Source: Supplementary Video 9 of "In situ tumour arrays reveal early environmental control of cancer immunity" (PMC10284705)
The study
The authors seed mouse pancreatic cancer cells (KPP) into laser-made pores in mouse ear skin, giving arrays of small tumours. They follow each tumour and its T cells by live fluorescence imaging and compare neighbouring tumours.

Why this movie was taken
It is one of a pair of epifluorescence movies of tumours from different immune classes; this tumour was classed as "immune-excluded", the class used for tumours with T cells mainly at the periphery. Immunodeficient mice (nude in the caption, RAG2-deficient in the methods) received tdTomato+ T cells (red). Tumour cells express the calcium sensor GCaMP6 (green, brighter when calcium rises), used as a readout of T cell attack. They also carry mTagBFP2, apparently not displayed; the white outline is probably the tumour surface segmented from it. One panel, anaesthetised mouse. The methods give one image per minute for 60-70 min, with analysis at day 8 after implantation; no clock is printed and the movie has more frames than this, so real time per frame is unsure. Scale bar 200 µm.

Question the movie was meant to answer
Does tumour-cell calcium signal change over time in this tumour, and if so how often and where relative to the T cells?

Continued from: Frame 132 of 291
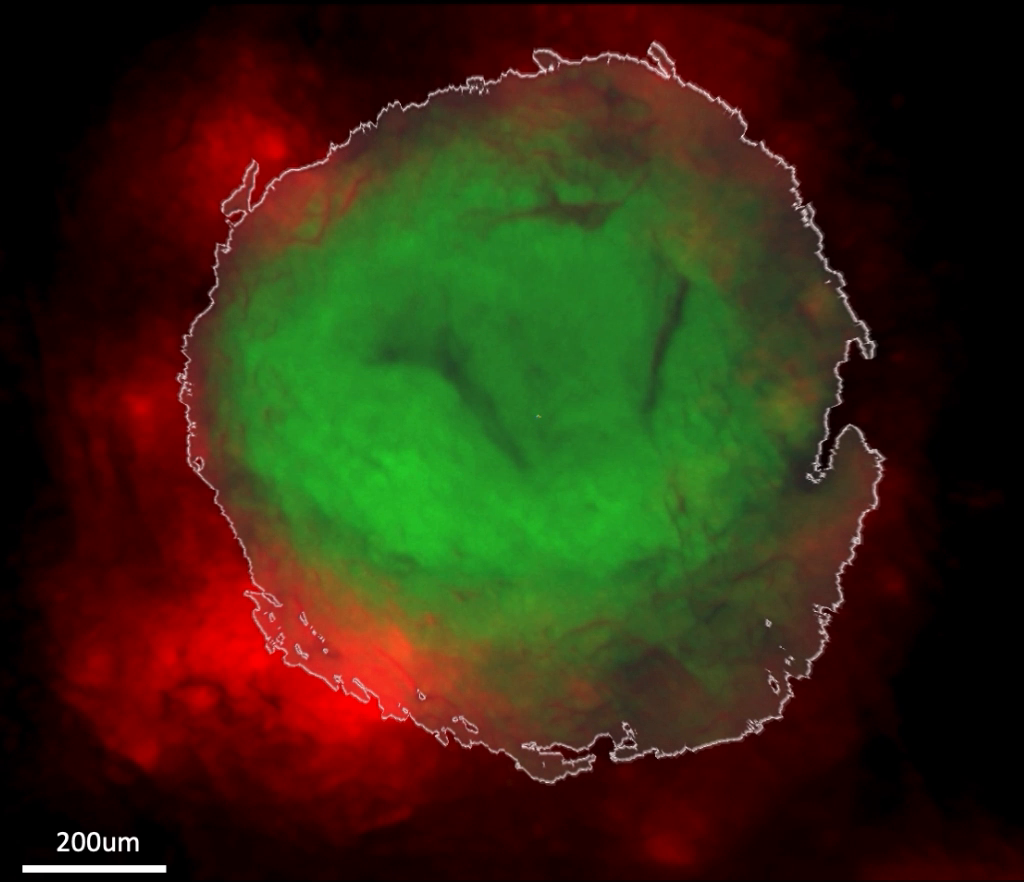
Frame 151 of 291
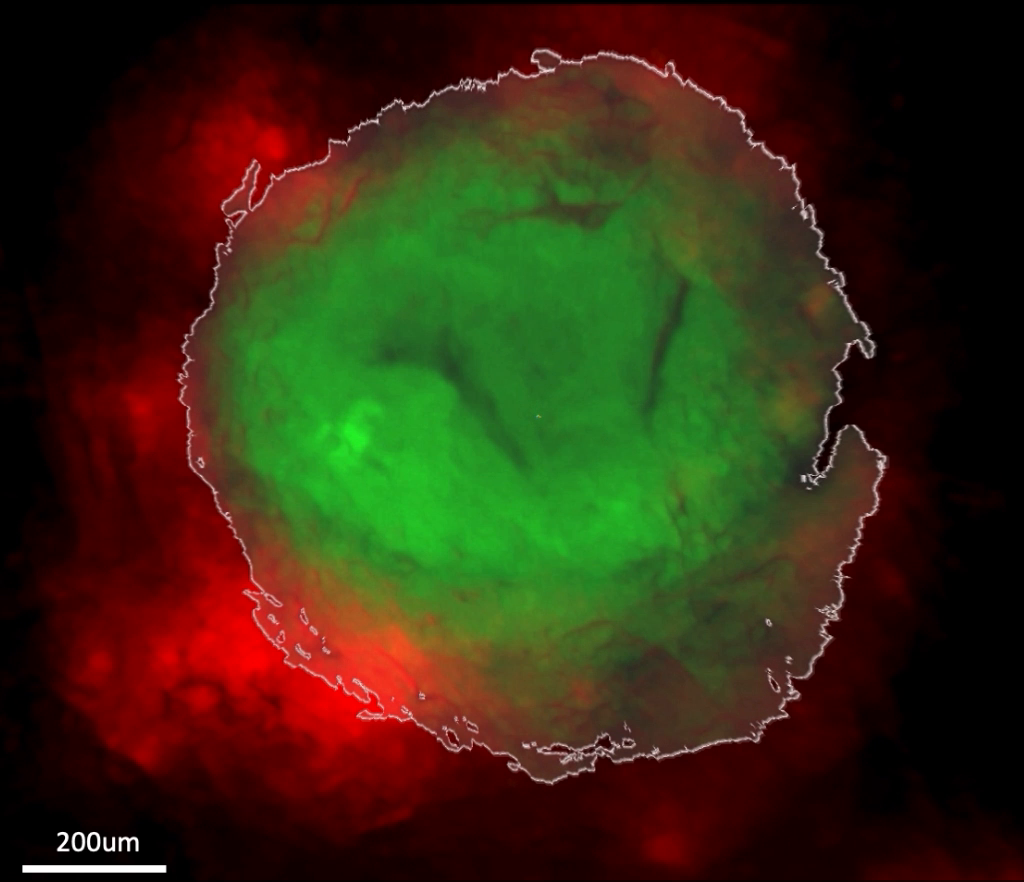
A cluster of tumour cells in the bright body raises its calcium abruptly at the end of this interval, the strongest event so far. Its GCaMP6 signal is near its surroundings at frame 148, then stands out by about 17% at frame 151 as several joined foci and a curved strand, roughly 100 µm across. Nearby tissue barely changes, so a focus shift cannot explain it. The near-simultaneous brightening probably reflects calcium entry or store release in several coupled cells, or a shared trigger; spread from a first cell is not resolved within one sampling step.

A weaker patch, closer to the central cleft, had brightened at frames 133-139 and kept about half of its excess through frame 147. The site of the new flare itself was slightly raised around frames 67-108. Events about 120 µm apart suggest an intermittently active region, not one oscillating cell.

The new flare lies roughly 200 µm inside the tumour outline, with no resolvable T cell touching it, while the tdTomato collar has not advanced. Spontaneous signalling therefore remains plausible, though a hidden T cell could be attacking there. Rapid decay would indicate clearance or sensor loss; a sustained signal would suggest unrepaired calcium entry.

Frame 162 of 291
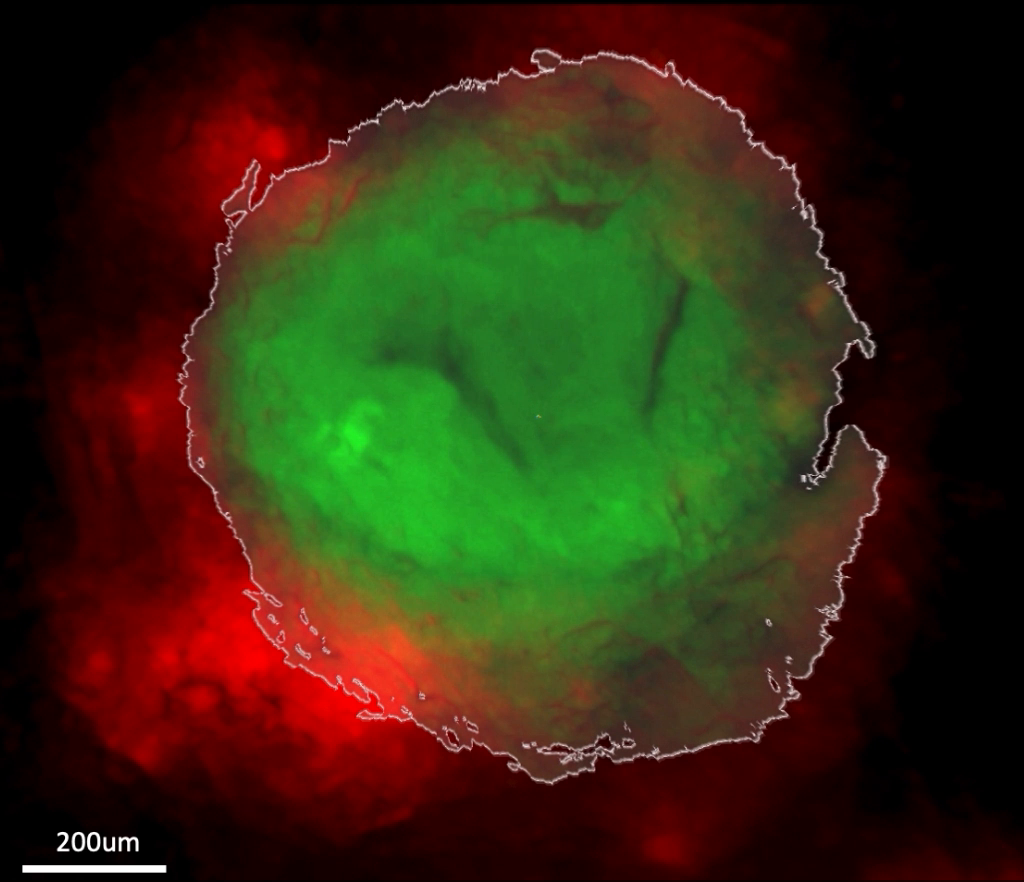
The movie adds no new time point here: frames 151 through 162 repeat one camera image, so the tumour-cell cluster is caught at a single moment of raised calcium. Its joined GCaMP6 foci and curved strand look unchanged because the picture is unchanged. I therefore cannot tell a calcium plateau from a short pulse, nor exclude movement of the signal between cells. In other work, perforin-dependent calcium events in melanoma cells lasted a median of about 30 s (PMC8410835), shorter than the one-minute sampling in the methods.

This moment does show the event's reach. The strong rise is confined to roughly 100 µm, and a much weaker one is visible beside the central cleft, about 120 µm away. Most tumour cells between and around them stay near rest. The shape, several bright bodies joined by a strand, suggests a few neighbouring cells or one branched group, blurred by depth. Coupling through gap junctions or ATP, or one shared trigger, could explain their being raised together.

No T cell is resolvable at the cluster, and the adjoining rim shows no clear flash.

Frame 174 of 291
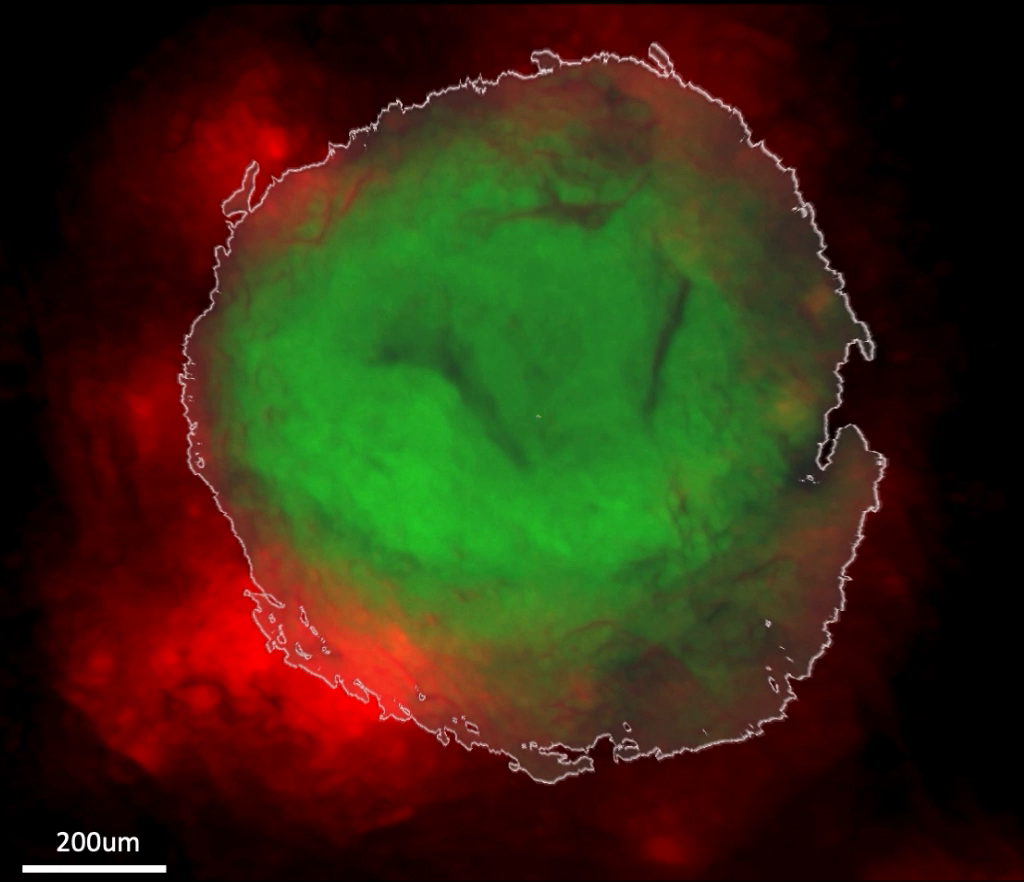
The active tumour-cell cluster lets its calcium fall back to the level of its neighbours. At frames 163-165 its GCaMP6 excess has dropped by about a quarter and the curved strand has faded; at frame 166 only a small remnant is left, and by frame 174 it is gone. The event therefore spans two camera images, with a remnant in a third, perhaps two to three minutes at one image per minute. Texture nearby stays sharp, so a focus change is unlikely. Calcium entry or store release probably stopped, letting pumps clear the cytosol.

As the cluster fades, a weaker patch about 120 µm away beside the central cleft is at its highest, at frames 163-173, and then drops by about half. This could be a delayed response passed between tumour cells or an independent event; nothing in between is seen to carry a wave.

Recovery to resting signal, with no dark gap, favours intact or resealed cells over permanently open pores, though sensor leakage hidden beneath out-of-focus glow remains possible. The tdTomato collar does not advance, and no T cell visibly arrives or leaves as the flare ends, so the trigger remains open.

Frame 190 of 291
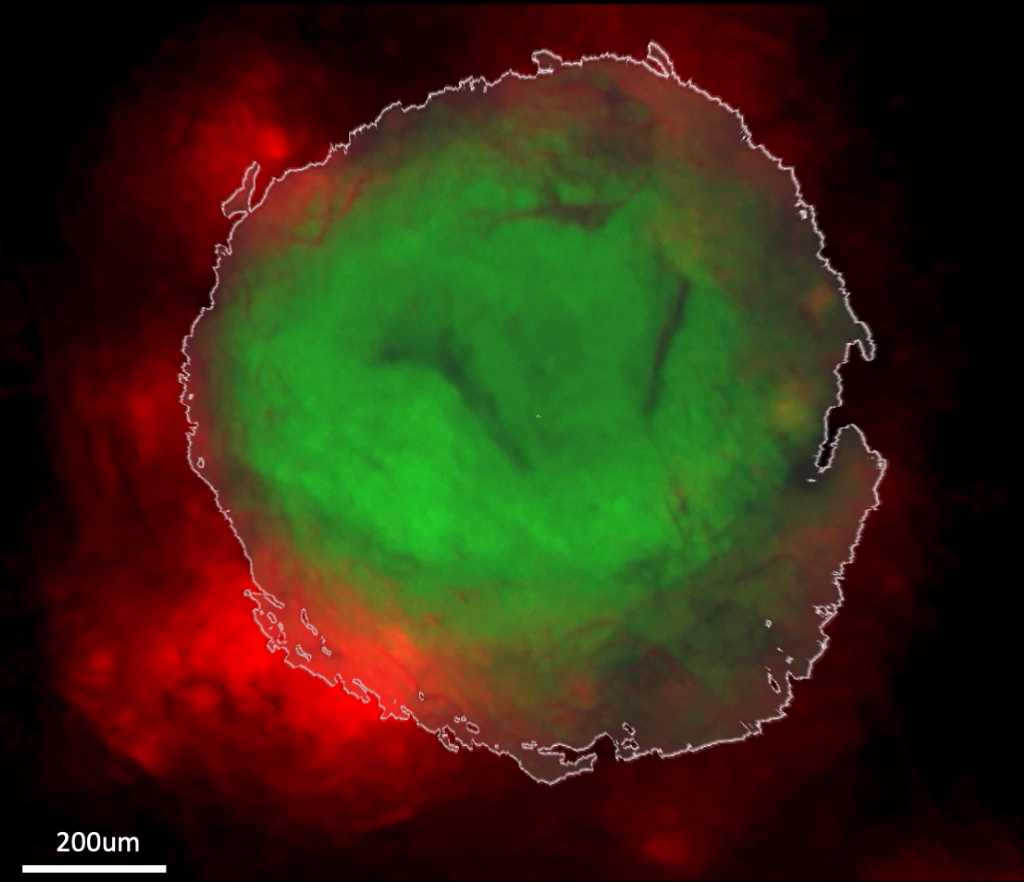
Most tumour cells stay at resting calcium through this interval, including the cluster whose flare ended by frame 166. Its GCaMP6 signal remains level with neighbouring tissue and no dark gap opens there, so continued recovery is the simplest reading. Cells that had burst and lost their sensor might have left a local dim patch, although glow from tissue above or below could hide a few. The weaker patch beside the central cleft also keeps fading.

By frame 182 a faint, cell-sized focus emerges at the edge of the bright body facing the T cell-bearing skin, roughly 100 µm inside the outline. It could be the start of a calcium rise in one cell or a few neighbours, and is still too weak to judge.

The T cells keep their peripheral pattern, with no visible advance of tdTomato signal into the core and no clear calcium flash in the adjoining rim. The outline changes in one step near the notch by frame 182 while the tissue stays in place, so this is probably segmentation, not tumour shrinkage. Calcium activity therefore still looks intermittent and local, with its cause unresolved.

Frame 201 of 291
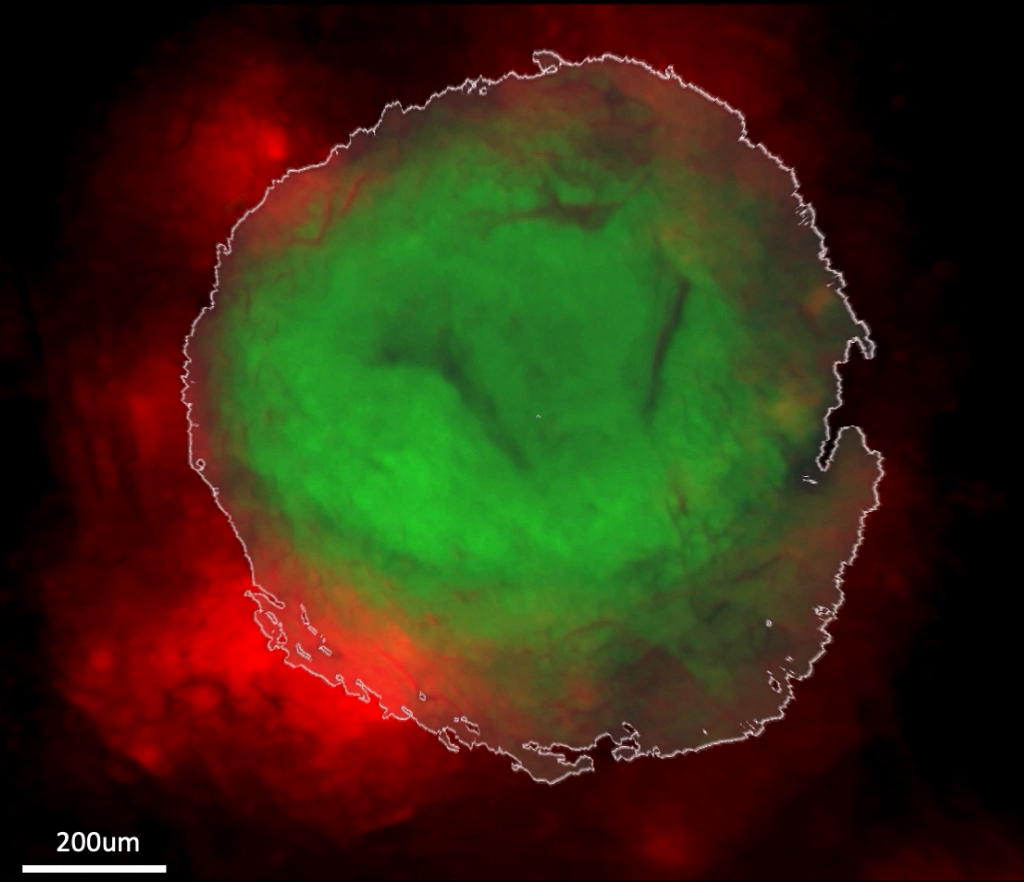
A small group of tumour cells, possibly just one, completes a calcium rise at the edge of the bright body facing the T cell-bearing skin. The compact GCaMP6 focus that was faint at frame 182 is strongest at frames 191-196, weakens by more than half at 197-200 and has gone at frame 201, while nearby texture stays in place. Rise and fall over three successive camera images favour a calcium transient over a focus change, and a duration of minutes rather than seconds. That is longer than the 30 s median of perforin events in melanoma cells (PMC8410835), so repeated hits or spontaneous signalling would explain it better than one brief hit.

The focus lies roughly 100 µm inside the tumour outline, nearer the margin than the frame 151 flare. That position fits a T cell hit better than the deeper events did, but no T cell is resolvable at the focus and the densest collar is farther along the flank.

The frame 151 cluster does not flare again, and tdTomato shows no visible advance. The narrow outline loop near the upper T cell cluster vanishes by frame 201 without tissue change, supporting the earlier segmentation reading.

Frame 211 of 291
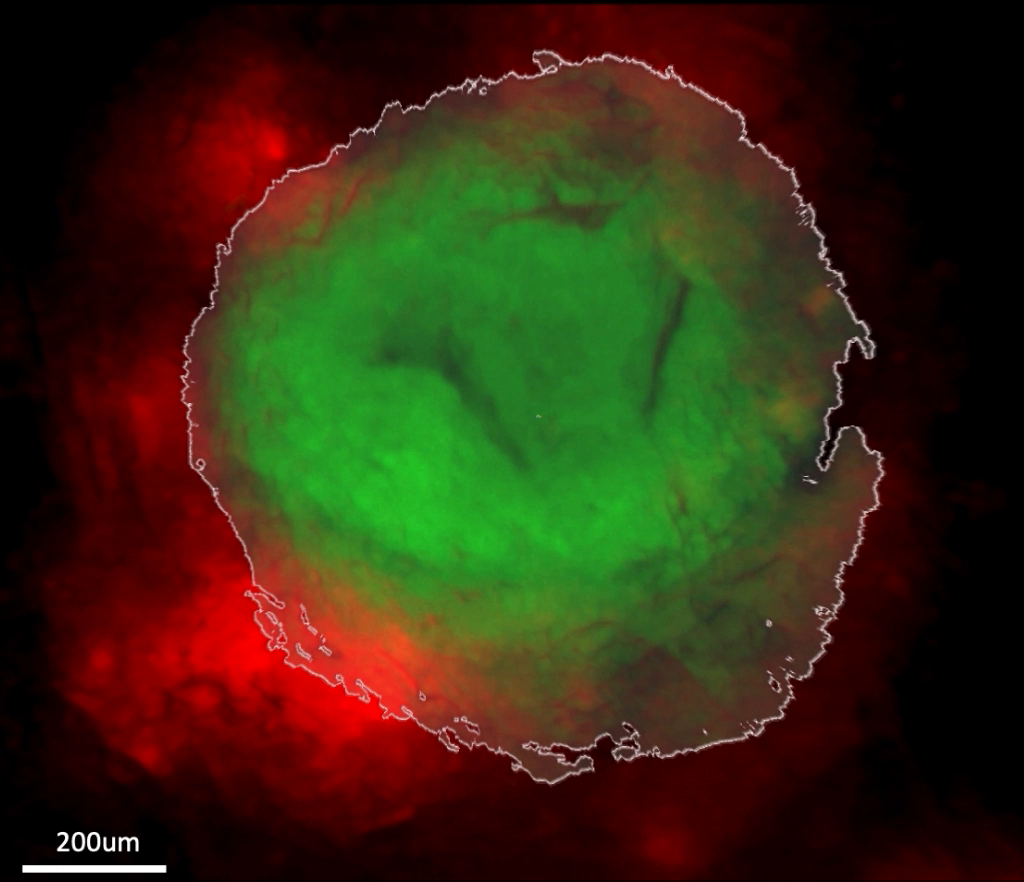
Nearly all the tumour cells stay at resting calcium, and neither the frame 151 cluster nor the focus of frames 182-200 flares again. The margin-facing focus therefore looks like an isolated transient so far, with no sign of repeated hits or spread to adjoining cells. One faint focus stands out from frame 201 in the dim rim between the upper T cell cluster and the dense flank, about 55 µm inside the outline, where tdTomato signal overlaps the tumour. If real, it would be the first calcium rise seen within the collar, but GCaMP6 is weak there and I hold it as possible only.

The T cells at the flank hold their arrangement: the diffuse tdTomato mass and the small bright clumps in the skin outside the tumour stay in place. This does not mean the T cells are immobile. Frames 201-211 are one camera image, so the interval contains little time. T cells in a mouse pancreatic tumour model crawled at about 5-8 µm per minute (PMC9913970), and single-cell movements on that scale would be lost in the blur. The stable pattern shows only that there is no abrupt collective advance.

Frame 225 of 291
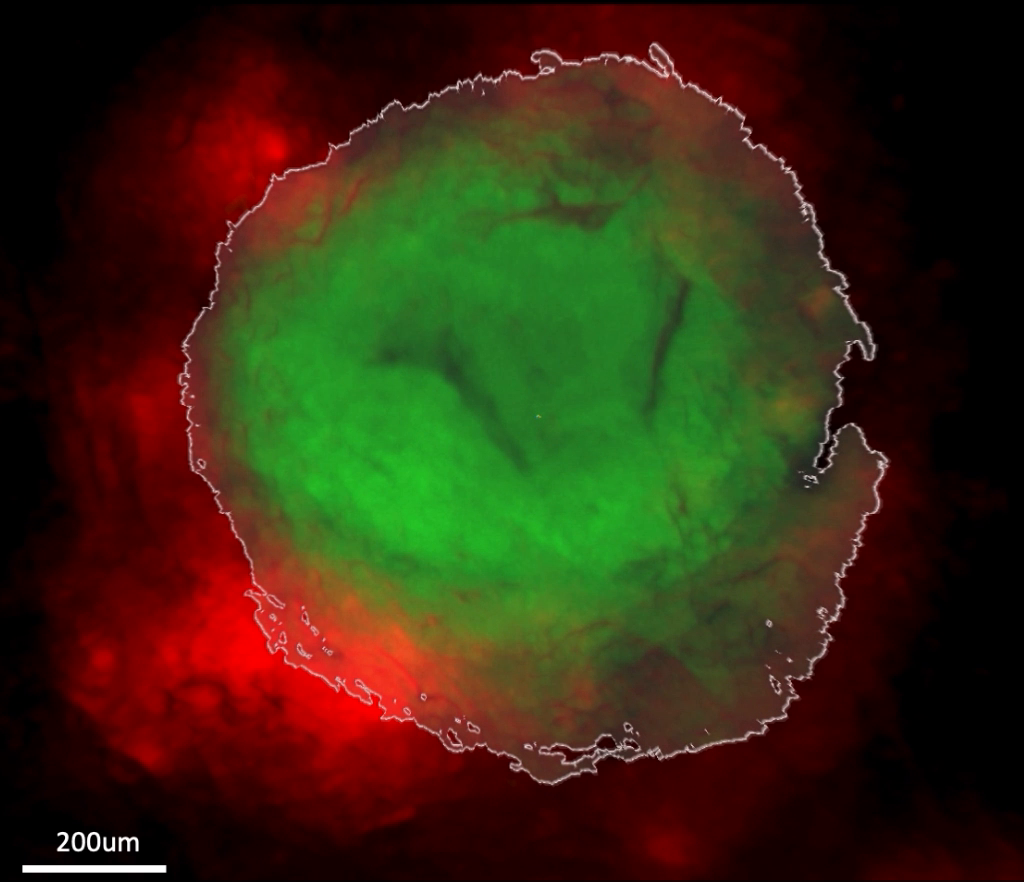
Small groups of tumour cells near the flank-facing edge of the bright body raise calcium briefly. Two compact GCaMP6 foci stand out at frames 212-215, roughly 130 and 175 µm inside the outline. By frame 216 the deeper one has gone and the other is fading. One sits within a cell's width of the focus seen at frames 18-24, so the same cell or a neighbour has probably been active twice. Surrounding texture is not sharper, which argues against refocusing. The faint rim focus also persists through frame 215 and is gone at 216.

The frame 151 cluster shows neither a renewed flare nor a dark gap, which remains compatible with recovery, although a few lost cells could be hidden by glow from other depths.

The tdTomato-rich flank keeps its arrangement, and its densest part brings no flash in the adjoining rim. T cell proximity alone is therefore not producing a strong calcium response here. The T cells may lack productive contact with tumour cells, perhaps because matrix or depth separates them, or they may be in contact but not killing. This movie cannot distinguish these possibilities.

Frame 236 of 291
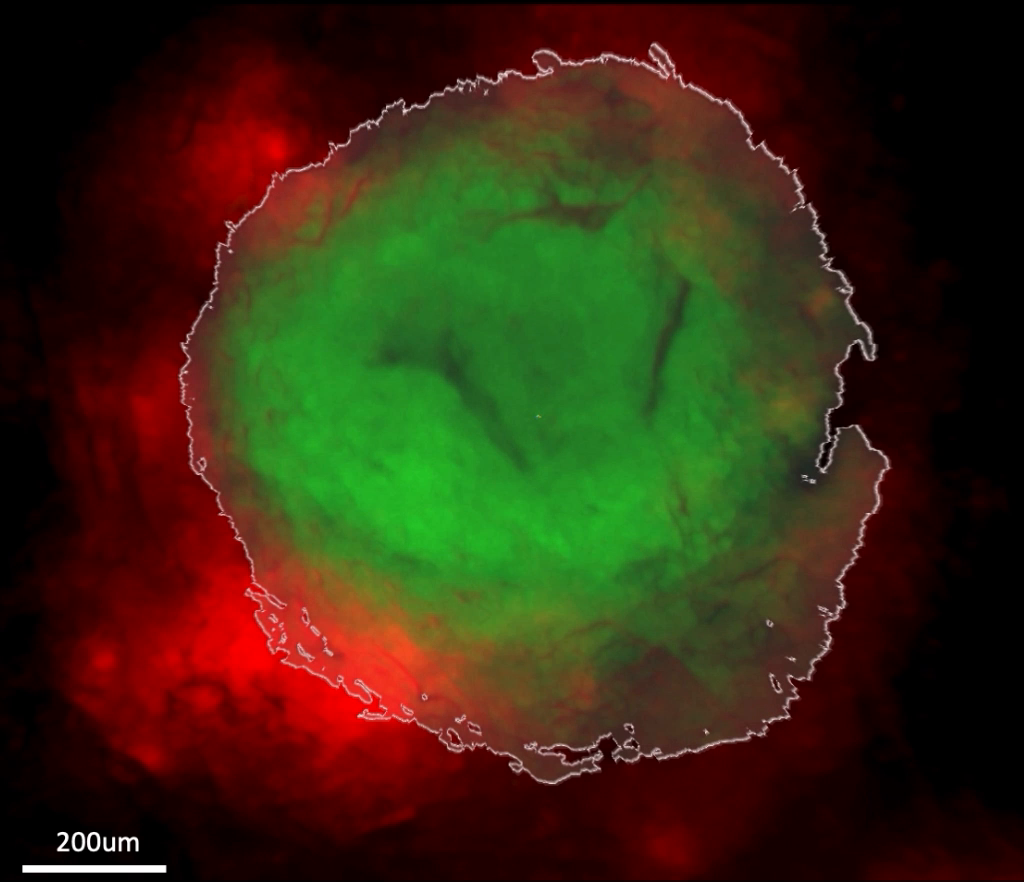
Most tumour cells stay at resting calcium, with one probable brief pulse in a single cell or small group between the central cleft and the upper T cell cluster. A compact GCaMP6 focus appears at frames 230-235, about 11% above its local background, and has roughly half that excess at frame 236, while the surrounding cells barely change. Calcium therefore rose locally and was being cleared without recruiting neighbours. Tissue texture is no sharper, so refocusing is unlikely.

The focus is roughly 160 µm inside the outline and nearly 90 µm from the one at frames 98-101, so different cells in the same region are involved. A slight rise had occurred at this spot at frames 191-196. A hidden T cell hit or spontaneous signalling would both fit, and no T cell is resolvable there.

The tdTomato collar does not visibly advance, and the rim beside its densest part shows no clear flash. The narrow outline loop near the upper T cell cluster reappears at frame 230 and is gone by frame 236 without tissue change, so it again reflects segmentation and not invasion.

